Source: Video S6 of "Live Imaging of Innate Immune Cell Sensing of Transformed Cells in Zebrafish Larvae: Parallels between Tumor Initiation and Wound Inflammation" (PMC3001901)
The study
The authors film innate immune cells in the skin of living, anaesthetised zebrafish larvae, near oncogene-expressing (V12RAS) skin cells or wounds.

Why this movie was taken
To give examples of leukocyte classes defined by reporter expression. The figure legend lists the larvae as Tg(fli:eGFP, LysC:DsRed). Green: Fli:eGFP, used to reveal myeloid cells; red: LysC:DsRed. MPO status is given in the labels, with no separate colour. Three confocal panels, each with colour-coded arrows. A: Fli+LysC−MPOlow (pink; tissue-resident macrophages) and Fli+LysC-high MPO-high (red; neutrophils). B: Fli+LysC-high MPO-high (red) and Fli+LysC-low MPO− (blue). C: Fli+LysC-high MPO-high (red) and Fli+LysC−MPO− (green). Large round green cells are not named here; in the paper's V12RAS lines, rounded cells with membrane GFP are V12RAS cells, but whether these larvae carry that transgene is unsure. Exact age is not given. Panel clocks differ: A runs 0–4410 s, C 0–2940 s; B reads 0 s in both first and last frames, with the same image. Panels were rescaled separately; scale bars 15 µm.

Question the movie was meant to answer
What shape does each leukocyte subtype have, and how does it move?

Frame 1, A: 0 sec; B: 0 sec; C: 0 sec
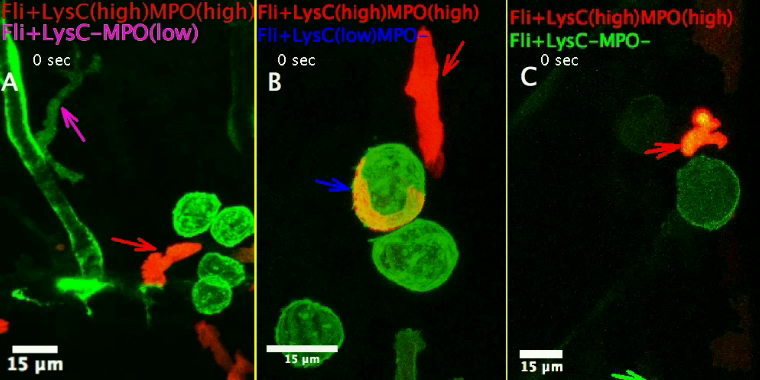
Zebrafish larval skin is patrolled by several kinds of leukocyte, and the reporters sort them here: fli:eGFP marks vessel endothelium and myeloid cells, while LysC:DsRed is strong in granule-rich neutrophils and weak or absent in other myeloid cells. Neutrophils elsewhere crawl fast by actin-driven, amoeboid shape change, whereas resident macrophages tend to stay put and probe with long processes. The movie asks whether each reporter class has its own shape and way of moving.

In A, the tissue-resident macrophage (LysC−, MPO-low) stretches slender, branched processes beside a fli-positive vessel, a shape suited to sampling its surroundings. The LysC-high neutrophils are unbranched but vary in form: bent near a cluster of round cells in A, drawn out to about 30 µm in B, and compact and lobed against a round cell in C. That range suggests deformable, probably motile cells, though one frame cannot show movement. In B, the LysC-low MPO− cell lies as a crescent around a round cell about 15 µm across, which could be close wrapping, early engulfment or overlap in projection. The round cells resemble V12RAS cells, with GFP at their rims in places, but their identity is unconfirmed. The LysC−MPO− cell in C is not yet clearly in view.

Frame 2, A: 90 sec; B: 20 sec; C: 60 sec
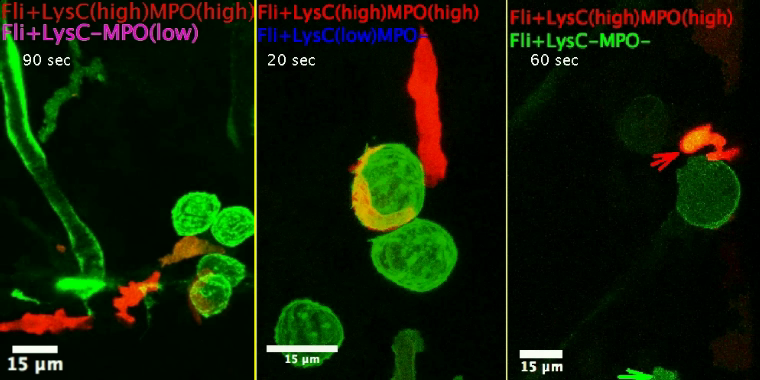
The LysC-high neutrophils are crawling quickly by remodelling their whole outline, as expected of actin-driven amoeboid movement. In A, one has pushed in beside the vessel base, its front advancing nearly 30 µm in 90 s. The bent neutrophil appears to have left the gap between the round cells and become ragged and many-lobed, though identity across so long a step is inferred. A cell with weaker LysC signal now fills that gap, probably the one at the edge earlier, and another overlaps a lower round cell. In B, the neutrophil's blunt front slides 2–3 µm along the round cell in 20 s. In C, the neutrophil flattens into an arch against its round neighbour.

The resident macrophage stays put, but its lower branch by the vessel is gone, suggesting process retraction. The LysC-low cell in B keeps its crescent, while its upper end spreads raggedly and its other arm shortens. Such remodelling favours an active cell wrapping its neighbour, without proving engulfment. The LysC−MPO− cell is just entering C.

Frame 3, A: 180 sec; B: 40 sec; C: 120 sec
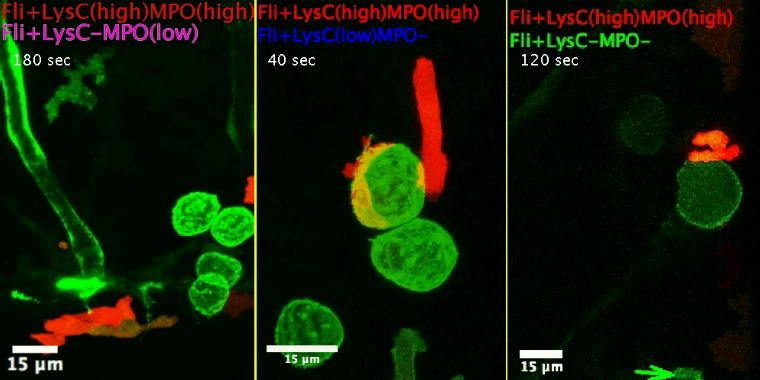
The LysC-high neutrophils keep moving along surfaces, and B shows both ends of the crawl. The rear draws in about 5 µm in 20 s while the front gains about 3 µm along the round cell, so the body shortens as it advances. In other neutrophils, actin polymerisation drives the front and myosin II contraction pulls in the rear.

In A, two neutrophils now seem to overlap below the vessel base. Beneath them lies a weaker-LysC cell with a narrow waist and a trailing lobe, probably one of those that were among the round cells; if so, it moved about 25–35 µm in 90 s. The round cells it left look intact, favouring passing contact over engulfment there. A fine fli-positive branched process, partly covered before, stays in place.

The resident macrophage reshapes its branches without leaving. B's LysC-low cell shortens its lower arm while its upper end pushes out small lobes, so its hold is not tightening steadily. In C, the neutrophil compacts into stacked lobes on its neighbour.

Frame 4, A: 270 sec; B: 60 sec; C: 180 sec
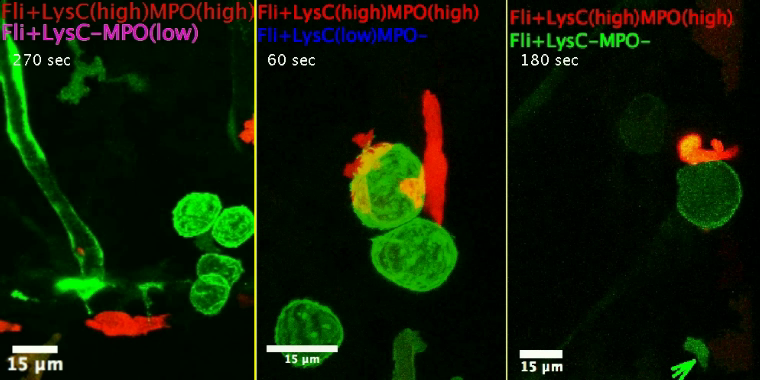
The neutrophils keep migrating, and B shows a whole-cell advance: the front slides about 6 µm along the round cell toward the junction with its neighbour while the rear follows by a similar distance in 20 s, roughly 18 µm/min. Length is now nearly conserved, so protrusion and rear retraction are probably better matched than in the previous step. In A, the overlapping cells beneath the vessel separate, leaving one spindle-shaped neutrophil with a frayed end. The weaker-LysC cell is probably the one leaving at the lower edge, about 25 µm away.

The resident macrophage extends a process about 14 µm away from the vessel while withdrawing lower branches, so it appears to sample by redirecting its arms. B's LysC-low cell thins along its crescent as a patch enlarges on the opposite face, either its own arm reaching round or a neutrophil lobe. In C, the neutrophil gathers into a rounded body with thin, curled projections, and the LysC−MPO− cell moves further into view, small and bent.

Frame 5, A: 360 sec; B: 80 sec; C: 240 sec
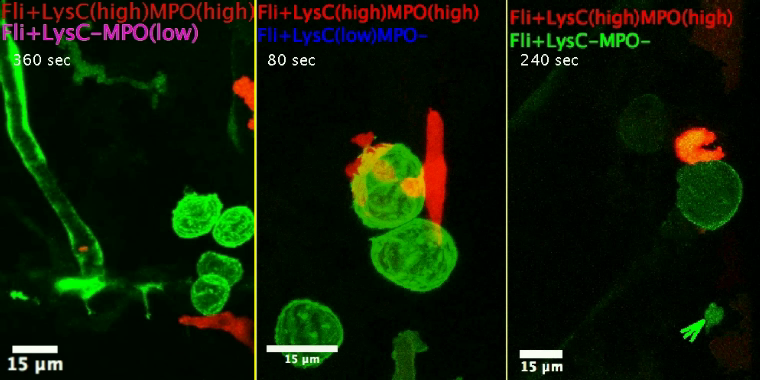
The LysC−MPO− cell in C now proves motile: it travels about 13 µm in 60 s and changes from bent to a small, compact body with short projections. This sets it apart from A's resident macrophage, also LysC−, which stays by the vessel, thins, and lengthens its outward process by about 7 µm while withdrawing its lower lobe.

Neutrophil crawling continues. In B, front and rear each advance about 4 µm, slower than before, and a narrow tip now overlaps the second round cell. The LysC-low cell's patch beside it rounds up without following it, favouring that cell's own arm over a neutrophil lobe; a second patch spreads inward from the crescent. In A, the spindle-shaped neutrophil has left the vessel base, probably becoming the tapered one about 30 µm away beneath the round cells, though another may have entered from the edge. The fine fli-positive process it covered remains intact. A weak, ragged fli-positive fringe appears on the upper rim of one round cell. It is dimmer than the round cell, so it is probably the edge of another fli-positive cell rather than a bleb of the round cell itself. C's neutrophil draws its projections into a cup without leaving its neighbour.

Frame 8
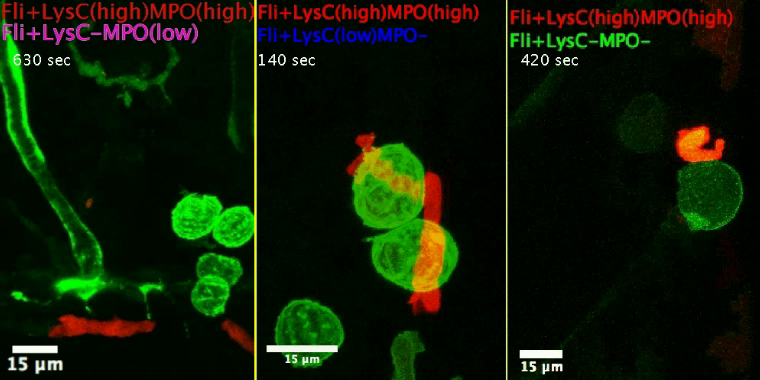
The LysC−MPO− cell in C now looks drawn to a target: it travels about 34 µm in 180 s, nearly straight, and ends as a compact patch at the lower rim of the round cell that the neutrophil holds from above. A local attractant, such as the hydrogen peroxide implicated at wounds (PMC3629559), could guide it, but chance contact remains possible. That neutrophil closes its cup into a ring, then reopens it without leaving.

In B, the neutrophil crosses the second round cell, which keeps its outline. Its rear advances steadily, 4–6 µm per 20 s, while its front surges about 9 µm, slows, then stalls and broadens, so protrusion is pulsatile. The LysC-low cell shortens its crescent as patches link into a band across its neighbour, supporting a reaching arm.

In A, the vessel-side macrophage extends a branch toward the round cells, then withdraws it. The weak fringe on the upper round cell grows into a branched fli-positive process by 540 s and has drawn back by 630 s, as a second LysC− cell probing from beside the round cells would do. A neutrophil slides over the lower round cells between 450 and 540 s and leaves them intact. Another, about 35 µm long, appears beneath the vessel, origin uncertain.

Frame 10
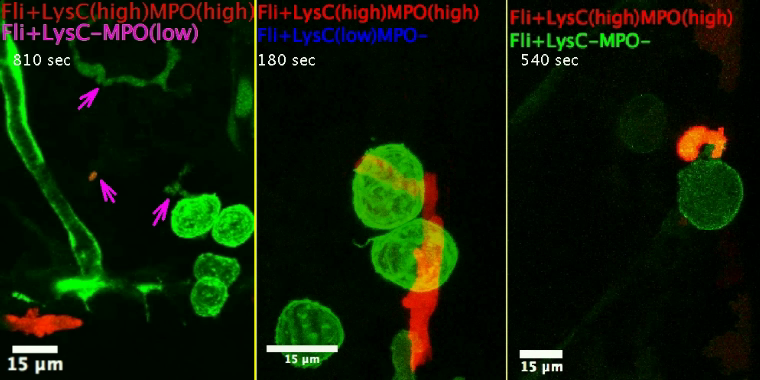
The LysC−MPO− cell in C keeps going past its presumed target: it crosses the round cell, covering about 30 µm in 120 s, and ends in the mouth of the neutrophil, which closes into a ring and reopens as an arch. This weakens the idea that the round cell was its goal; the neutrophil or a shared attractant may draw it.

In B, the neutrophil's front restarts, gaining 6–7 µm per 20 s while its rear holds still, so it stretches to just over 40 µm, probably because adhesion delays rear contraction. The LysC-low cell withdraws its outer lobes into a band across its neighbour, favouring crawling over engulfment. As it pulls back, a fine GFP-positive filament on the second round cell, at the junction the crescent had covered, lengthens from a stub to a curled thread several µm long. It is probably membrane drawn out by contact, or an exploratory process of the round cell.

In A, two neutrophils apparently file past the vessel base in the same direction, away from the round cells, at roughly 15–25 µm/min, suggesting a shared path or cue. The weak branched process beside a round cell extends again, and arrows mark it as a resident macrophage, so this second macrophage repeatedly probes and retracts.

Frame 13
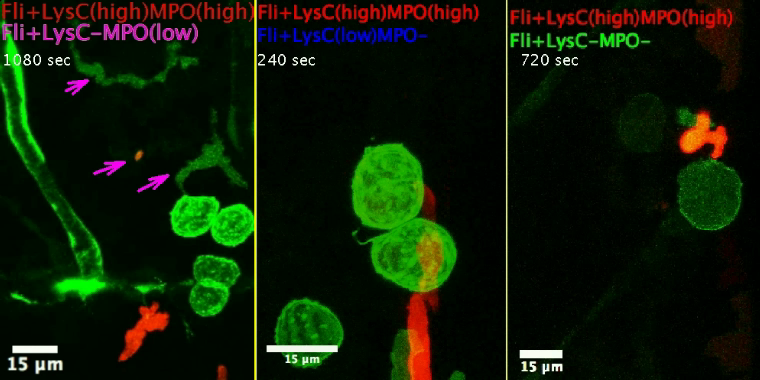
In C, the LysC−MPO− cell behaves as a patrolling cell, circling the neutrophil closely and coming out on its far side, about 25 µm along a curved path in 180 s. The neutrophil is therefore probably a surface it surveys rather than its destination. The neutrophil stays put but forks into lobes.

In A, the resident macrophage by the round cells spreads from a small remnant into a branched body nearly 30 µm tall, then pulls its near edge back to a slender strand still reaching a round cell. The arrowed particle, carrying both reporters, moves about 18 µm toward this macrophage in 270 s. It is slower than neutrophils, and may be neutrophil debris carried inside a dim macrophage. One neutrophil crosses the lower round cell, leaving it intact, while another enters beneath the vessel; this mixed traffic weakens the earlier idea of a shared direction.

In B, the neutrophil's front leaves view while its rear gains only 2–3 µm, so it stays stretched. The LysC-low band fades in place, through thinning or a depth shift, without visible departure.

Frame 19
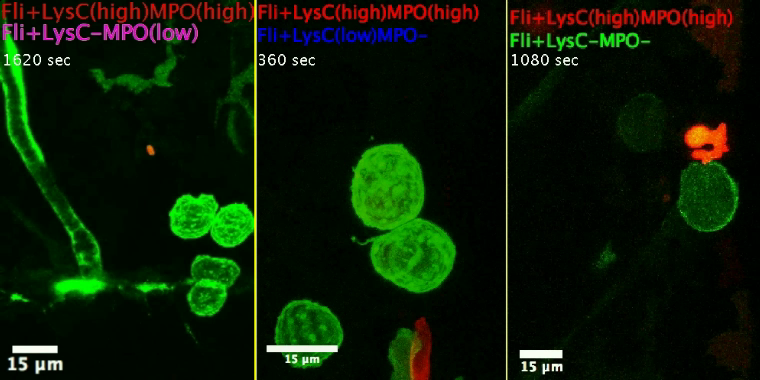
The surveying cells touch targets and then let go, and fine threads sometimes appear at the contacts. C's LysC−MPO− cell leaves the neutrophil, moulds itself as a crescent along the dimmer round cell's far rim, then crawls away compact, covering roughly 70 µm in 360 s at 9–15 µm/min, supporting patrolling over homing. A faint strand is left between that round cell and the neutrophil until about 960 s.

In B, the neutrophil's delayed rear finally releases, drawing about 28 µm past the second round cell in 120 s. In cultured neutrophils, RhoA-driven actomyosin contraction retracts the rear (PMC3808352), which would fit. On that round cell's nearer flank a GFP-positive filament grows to about 5 µm by 280 s and is drawn in by about 320 s. Such threads resemble the tethers this study shows between V12RAS cells and departing leukocytes, though here the puller is not seen.

In A, the neutrophil beneath the vessel spreads between round cells, crosses one and leaves view, again without visible engulfment. The nearby resident macrophage shifts its slender arm to the neighbouring round cell, holds contact for minutes, then shifts about 20 µm toward the edge; a short spur briefly marks that round cell's rim. The particle moves only about 4 µm and does not follow, so this macrophage is not carrying it; a dim host remains possible.

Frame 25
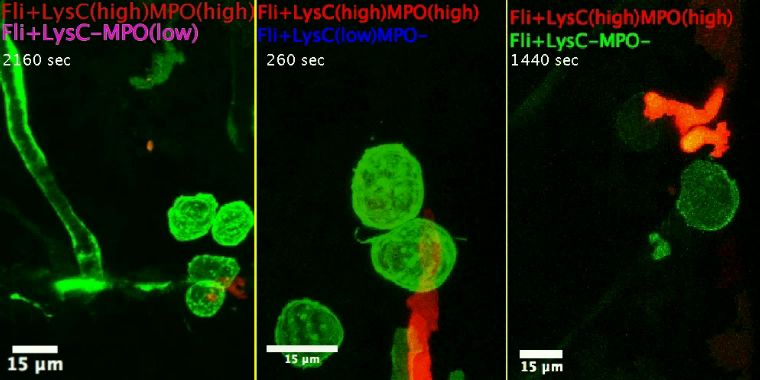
The neutrophil in C finally lets go of its round cell and meets another. It opens its ring, flattens and shifts about 12 µm toward the dimmer round cell, then swings back into a lobed arch. As it leaves, a fine GFP-positive thread roughly 10 µm long arcs up from the rim it had held, and stubs remain afterward, so release probably draws out round-cell membrane. A second LysC-high neutrophil enters by about 1260 s and extends over the dimmer cell, its front covering roughly 14 and then 24 µm per minute, and touches the first. A shared cue or neutrophil-derived signal could draw it, though chance remains possible. The LysC−MPO− cell travels outward until 1260 s, then turns back at 8–10 µm/min toward the brighter round cell, so its patrol is not simply outward.

In A, the upper resident macrophage withdraws its vessel-side arm by about 13 µm and compacts, so its body now lies well away from the vessel it began beside. A neutrophil passes beneath the vessel at roughly 15 µm/min. That cell, or another from the far edge, then overlaps the lower round cells, which stay intact. The particle barely moves, favouring debris.

B's clock now counts down: the footage replays in reverse, so the neutrophil's apparent return is not real migration.

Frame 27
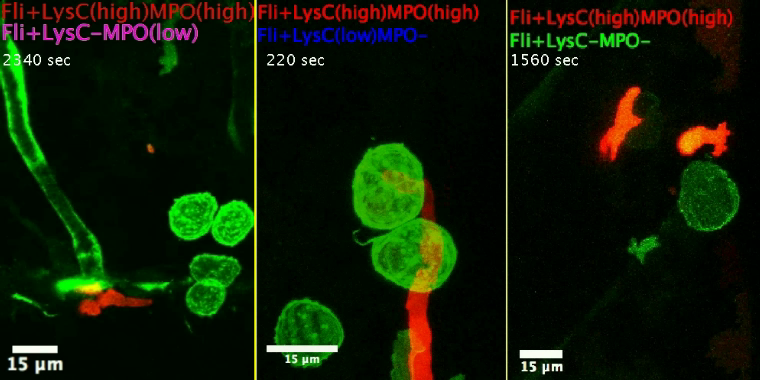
The second neutrophil in C breaks contact with the first within 60 s and crosses the dimmer round cell, while its partner keeps its arch on the brighter one. The meeting was therefore brief, with no stable cluster forming. Its body moves about 18 µm in the first minute, then about 6 µm as it forks into a Y and reduces one arm to a short spur. Neutrophils elsewhere often extend competing fronts and keep one, which probably explains the slowing.

The LysC−MPO− cell rounds up, sprouts short projections and shifts about 5 µm away from the brighter round cell, so its earlier turn was not sustained homing.

In A, a neutrophil leaves the lower round cells, compacts at their edge and stretches beneath the vessel base at roughly 12 and then 16 µm/min. Its LysC signal goes with it, and the round cells remain intact, favouring passage over engulfment. The upper resident macrophage withdraws its vessel-side part and narrows. B, still reversed, adds nothing new.

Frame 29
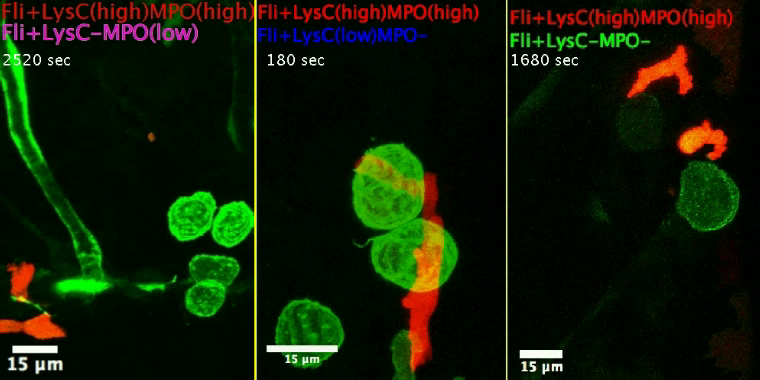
The second LysC-high neutrophil in C now leaves the dimmer round cell, confirming a brief encounter. It slides along the cell's rim, its body moving about 10 and then 13 µm per minute, so the earlier slowing was only a pause. Its tapered rear draws up about 7 and then 15 µm, just touching the rim, while the front splits and one arm bends back toward the first neutrophil. Competing protrusions probably decide where it turns next. The first neutrophil curls its arch into a hook without leaving.

The LysC−MPO− cell continues away from the brighter round cell at about 8–12 µm/min, compacting and then fading sharply, probably by moving out of the imaged depth.

In A, the neutrophil beneath the vessel fades to a remnant by 2430 s. Two LysC-high cells then appear at the far edge, flanking the fine fli-positive process; one may be the same cell. The upper resident macrophage is leaving: its trailing end draws up toward the upper border of view, where only its tip shows. Since the start its body has shifted about 45 µm, roughly 1 µm/min, so a resident macrophage can relocate slowly while it probes. B, reversed, adds nothing new.

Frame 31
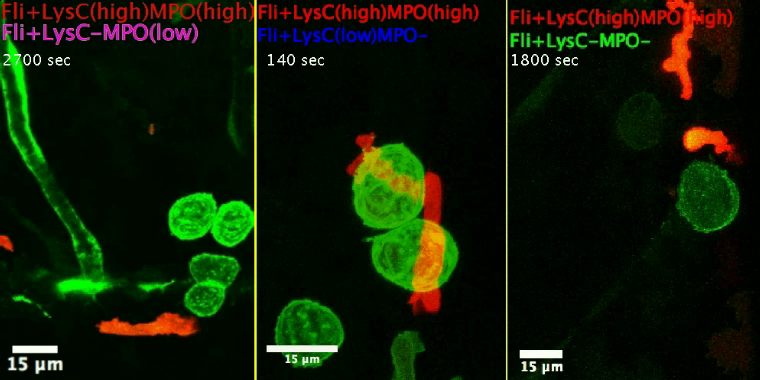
The second LysC-high neutrophil in C resolves its competing fronts and turns away from both its partner and the dimmer round cell. Its trailing tail, which still touched that cell's rim, is withdrawn. The front facing away gains about 8 µm in 60 s, then reaches the edge of view, while the arm bent toward the first neutrophil advances no further and becomes the rear. Actin polymerisation has probably concentrated in the winning front, with contraction retracting the losers. The first neutrophil sends up a short projection, retracts it and unfolds into a comma, staying beside its round cell. The LysC−MPO− cell is no longer detectable.

In A, the two neutrophils flanking the fine fli-positive process part in opposite directions, leaving it intact, so they share no single directional cue. One exits. The other's front speeds from about 6 to 23 µm/min as the cell stretches to about 34 µm and passes beneath the lower round cells without visible engulfment. B, reversed, adds nothing new.

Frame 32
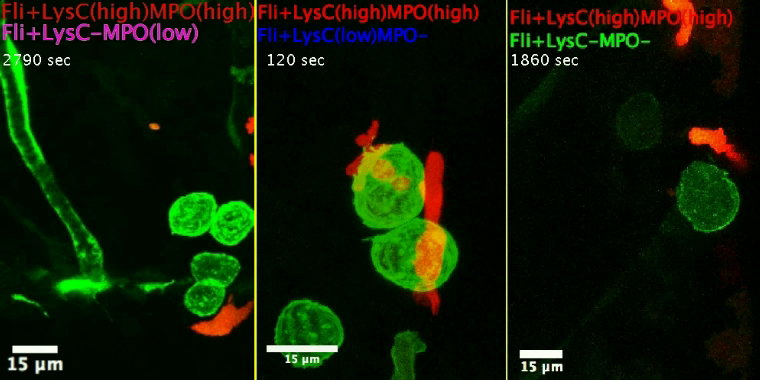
The neutrophil in A now shows a rear-led phase of crawling. After stretching, it draws its tail in about 32 µm over 90 s (roughly 21 µm/min). Its front gains at least 18 µm, but by then part of the cell lies beyond the edge of view, so its full length cannot be judged. Myosin-driven contraction, with release of rear adhesions, probably pulls the body forward. The visible part broadens beside the lower round cell and forks, with a short spur along that cell's flank and a longer arm toward the far edge, perhaps competing fronts. The round cell keeps its outline, so this still looks like passage.

New LysC-high cell parts enter at the far edge beside a slender fli-positive strand that has stood there unchanged, probably a vessel or vessel sprout. A small branched LysC− cell part enters above them, perhaps the resident macrophage that earlier withdrew to this edge. The upper resident macrophage is no longer in view. The particle barely shifts.

In C, the departing neutrophil pulls its rear up about 19 µm in 60 s, while the first neutrophil straightens into a ragged wedge but stays beside its round cell. B, reversed, adds nothing new.

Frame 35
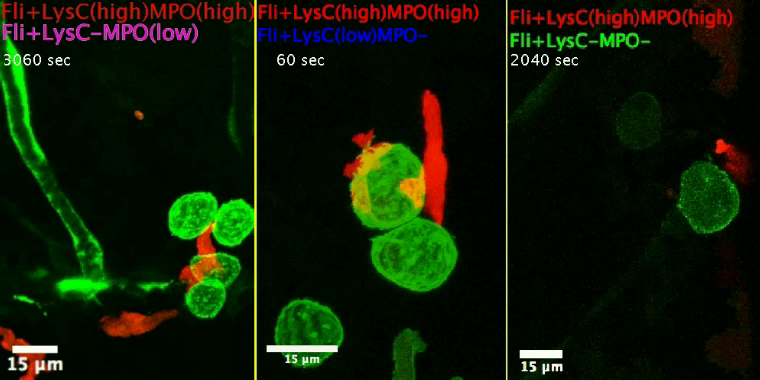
The neutrophils in A show how readily they squeeze past stationary cells. A newly entered LysC-high cell threads between the two upper round cells, its front advancing about 23 µm in 90 s (roughly 15 µm/min) and then about 15 µm in the next 90 s as it forks over the lower pair. Its tail, drawn into a neck about 5–6 µm wide, follows by about 18 µm. Such narrowing suggests that contraction pushes the soft body through the gap, though it may pass partly above or below. The round cells keep their outlines, so contact again ends without visible engulfment.

The neutrophil that forked earlier leaves at the far edge. Another LysC-high cell goes from a ragged form to a tapered spindle while moving about 25 µm toward the vessel base in 90 s. The small branched LysC− cell part at the edge goes out of view again, leaving only the fixed fli-positive strand. The particle drifts about 6 µm, away from the round cells.

In C, the second neutrophil has left, while the first withdraws its exposed lobe by about 9 µm and dims, probably slipping out of the imaged depth. B, reversed, adds nothing new.

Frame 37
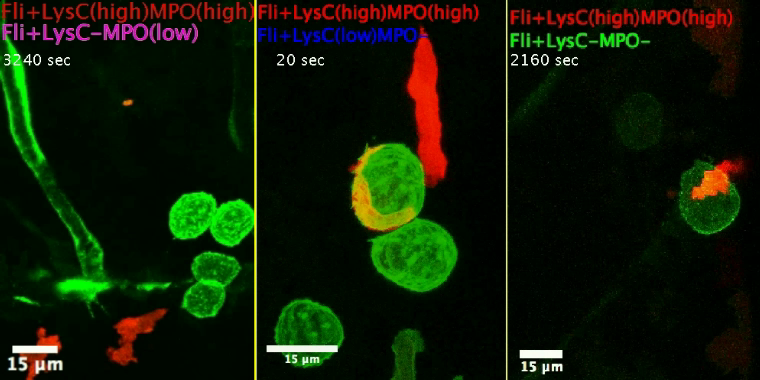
The neutrophil in C resumes crawling by climbing onto the round cell it has held for most of the movie. Its front advances about 7 and then 9 µm per minute across that cell's face, widening into a ragged, lobed sheet about 12 µm across, while the exposed lobe beside the rim is drawn in. The earlier dimming was therefore not the start of a departure. The overlap could be spreading above or below the round cell, and engulfment is not shown.

In A, the neutrophil that threaded the gap clears the round cells. Its front and rear both move about 16–17 µm in 90 s, so protrusion and rear retraction are well matched. It then changes from a spindle to a branched, lobed form as its rear draws away a further 19 µm or so. All four round cells remain intact, again favouring passage. The spindle ahead of it has probably gone to the far edge. No arrowed resident macrophage is in view, and the particle drifts another 6 µm or so away from the round cells without any visible carrier. B, reversed, adds nothing new.

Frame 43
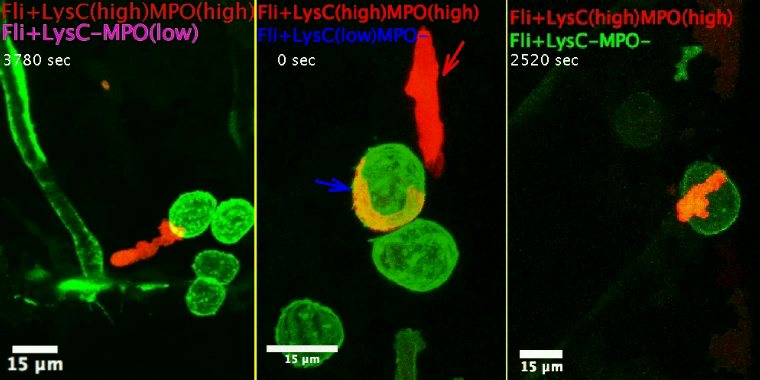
One neutrophil in A is held up at the vessel base. It turns up to the base at roughly 11 µm/min, then sits there for about 180 s. Its front creeps only 2–4 µm per 90 s past the fli-positive strip while its rear bunches into a round lobe behind. The body then comes through and the front gains about 15 and then 11 µm per 90 s, touching an upper round cell. Probably a small leading protrusion found a way past and contraction pushed the bulk after it, though it may have passed above or below. An earlier neutrophil ran along this base without such a stall, so the base need not block crawling; crossing it may be harder than following it. Vessel and round cells stay intact. The other neutrophil leaves.

In C, the neutrophil stretches across its round cell's face, draws in its exposed end, then stalls there; overlap still does not prove engulfment. A small LysC− cell reappears beyond the dimmer round cell, moving about 11 then 6 µm per minute, perhaps the earlier patroller. The particle in A drifts about 1 µm/min. B is frozen, adding nothing.

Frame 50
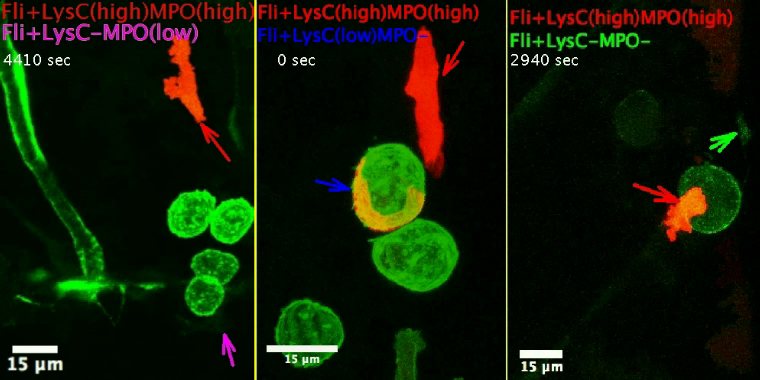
The leukocytes end the movie still touching targets and releasing them. In C, the LysC−MPO− cell calls on both round cells in turn: it presses on the dimmer one's rim, travels about 40 µm in 120 s to overlap the brighter one, moulds along its far rim and leaves at about 13 µm/min. This strongly supports patrolling. The neutrophil there withdraws partly from its round cell's face, drawing its far end back about 7 µm and gathering ragged lobes outside the rim; much of it still overlaps, but the partial withdrawal argues against engulfment.

In A, one neutrophil reorients away from the round cells and leaves at about 12–14 µm/min, probably by building a new front. A second drapes over a round cell as a crescent, then peels off within 90 s and crawls away with a forked rear. A crescent can therefore be mere passage, and is not unique to B's LysC-low cell. All the round cells stay intact. The particle dims, then vanishes as the first neutrophil passes over its position, so uptake or a depth shift is possible. A faint fli-positive cell, arrowed as a resident macrophage, comes into view beneath the lower round cells in the last frames; it is in a different place from the two followed earlier. B is frozen.

